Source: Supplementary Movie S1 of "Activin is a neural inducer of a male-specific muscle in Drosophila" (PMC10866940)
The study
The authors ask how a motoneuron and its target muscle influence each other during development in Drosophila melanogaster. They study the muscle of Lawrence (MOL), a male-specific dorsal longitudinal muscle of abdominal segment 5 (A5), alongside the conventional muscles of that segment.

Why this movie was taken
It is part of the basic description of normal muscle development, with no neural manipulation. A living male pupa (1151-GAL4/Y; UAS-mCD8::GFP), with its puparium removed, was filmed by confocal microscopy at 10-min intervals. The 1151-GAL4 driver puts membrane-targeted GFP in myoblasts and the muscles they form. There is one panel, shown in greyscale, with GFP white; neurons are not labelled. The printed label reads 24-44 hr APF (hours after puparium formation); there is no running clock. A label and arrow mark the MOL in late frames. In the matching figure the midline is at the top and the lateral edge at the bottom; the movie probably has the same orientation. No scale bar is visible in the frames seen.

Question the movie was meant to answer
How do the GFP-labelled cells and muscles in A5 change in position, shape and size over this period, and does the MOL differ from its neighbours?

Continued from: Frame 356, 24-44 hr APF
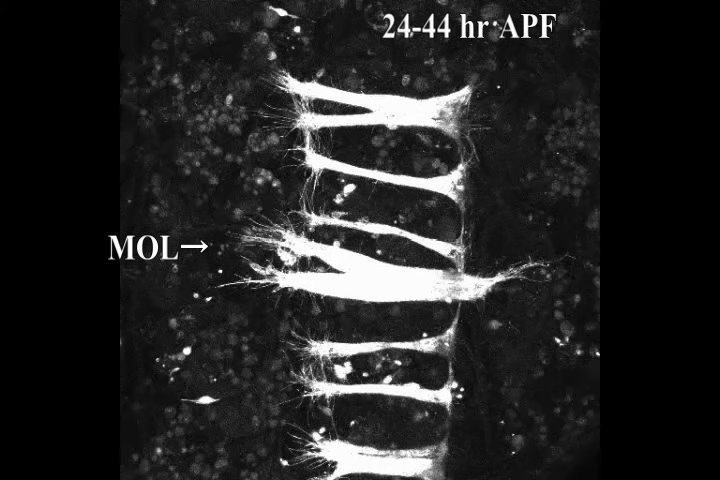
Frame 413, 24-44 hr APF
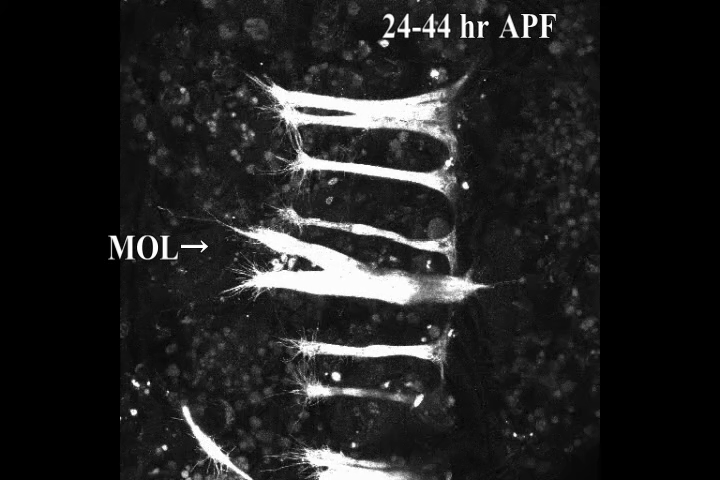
The MOL's net growth has shifted back to its forked end. Allowing for the shared drift of the column, both arms extend farther past the conventional fibres. The dorsal arm gains most, as its spray of fine processes is replaced by a stout taper with one very long filament, as expected when exploratory protrusions precede the advancing myotube. The unforked end's branched extension instead withdraws to a short point, so the outgrowth I described there was transient. The fork moves only slightly and remains open, with rounded cells still between its arms.

The conventional fibres barely lengthen. The two most dorsal draw together, leaving a short slit, while many threads and bright cells between fibres dwindle, probably as unfused myoblasts disperse or are incorporated. Fluctuating dimming at several fibre ends again suggests overlying tissue, not muscle loss.

Outside the column's lateral part, a new elongated muscle-like body forms. A small branched cell, joined for a time by a second, enlarges, keeps one end roughly in place and shoots out laterally as a long oblique rod, most of the change taking less than an hour. It is probably a young myotube built from loose myoblasts, perhaps belonging to the neighbouring segment, though fusion itself is not resolved.

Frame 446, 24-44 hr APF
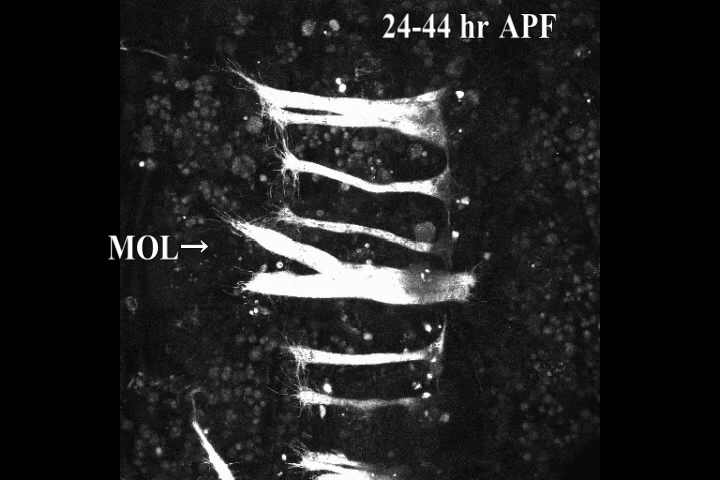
The MOL is reshaping its ends without a clear gain in length or girth. Allowing for the column's shared shift, the dorsal arm stops advancing, its single very long filament gives way to a short brush, and the fork stays open, so merging has not progressed. At the unforked end, the pointed tip is lost late in the interval and becomes broad and square with a short fringe. In embryos, myotubes lose filopodia and round their ends as they attach to tendon cells (PMC6127725), so the muscle could be settling onto tendon, but earlier blunt phases were followed by renewed outgrowth.

Most cells between the MOL's arms disappear early, leaving one or two rounded ones. No cell is seen entering the muscle and the trunk's width only fluctuates, so fusion and dispersal both remain possible.

The conventional fibres stay thin. The MOL's dorsal neighbour loses its tie to the thread joining the fibre ends, and the next fibre bends, suggesting slack rather than strong tension. A very long, faint filament approaches the most dorsal fibre's end on the forked side, perhaps a process linking to the next segment. The oblique rod grows spines, then draws back laterally, trailing a thin process, consistent with a young myotube still exploring.

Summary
Myoblasts build adult dorsal muscles by spreading, sorting into parallel myotubes and probably fusing, while the myotube ends search for tendon cells. There is no running clock, but the movie holds 120 distinct images, which at 10-min spacing fill the labelled 24-44 h APF, so times can be estimated. At the start, a dense lateral group extends exploratory processes. It then spreads toward the presumed midline as a broad column. From about 27 h, clefts split the column into a ladder, mostly from lateral to dorsal, as material between fibres is cleared by fusion, retraction or dispersal. Links and gaps often re-form, so separation is reversible.

From about 30 h, two adjacent myotubes outgrow their neighbours, and by about 33 h they have converged at one end. The late label identifies this pair as the MOL. After that the MOL changes little in overall length and its shared trunk does not keep thickening; its two ends advance and withdraw by turns, while the fibre beside it becomes thinner. By the end, the conventional fibres are mostly thin, separate and smoother. The MOL remains forked, and some ends keep fringes, so development looks unfinished. The nerve, tendon cells and nuclei are unlabelled.

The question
The movie answers the question clearly for overall shape and position, but only partly for mechanism and exact size. At first there is only a lateral myoblast group, then a dorsally extended ladder without an obvious MOL, then two fibres converging beyond their neighbours, and then the labelled MOL. At the end, the MOL is roughly one and a half times as long as the adjacent thin fibres and about three times as thick at its trunk, although saturation may exaggerate width. It also passes its neighbours at both ends. Most of this difference is set early, by precocious outgrowth and pairing, and is later kept rather than increased. Tissue drift, dimming at the unforked end and the missing scale limit measurement. Fusion, nuclear number, attachment and nerve influence are not shown.

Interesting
First, the MOL arises from two converging strands and stays forked. In the companion movie with the same driver and a less saturated signal, two bars also close into one MOL, but no persistent fork is obvious there, so pairing may be usual and the lasting Y particular to this animal. Cell outlines are still visible inside the bars there, suggesting that the bars start as groups of cells as well as myotubes. Convergence is clear; cytoplasmic fusion is uncertain. Photoconverting a cytoplasmic protein in one arm would show whether it reaches the other, and founder nuclear markers would count founders.

Second, the MOL's ends advance in turn, and some extensions withdraw. It may be searching for more distant tendon sites than its neighbours use. I am fairly confident of the alternation, but only guessing at the cause. Filming with a tendon-cell reporter, then ablating selected tendon cells, would test this.

Third, the spine and links between fibres thin, break and re-form, and some cells probably leave the column. In the companion movie the Mind axon runs along the corresponding side of the ladder, crosses the gap lateral to the MOL and turns into it, with a spindle-shaped cell lying on it at one point. The spine here is therefore probably made of myoblasts on that axon, as expected from earlier work in which adult myoblasts migrate along peripheral nerves and male-specific muscles require innervation (PMC7190187). Whether those cells join the MOL, are exchanged or disperse is unknown. Outside the column, loose branched cells also build a small rod-like body within about an hour. Sparse nuclear labelling with tracking, plus timed blockade of fusion, would separate these fates, and cutting the nerve would test whether it carries a supply of cells to the MOL.

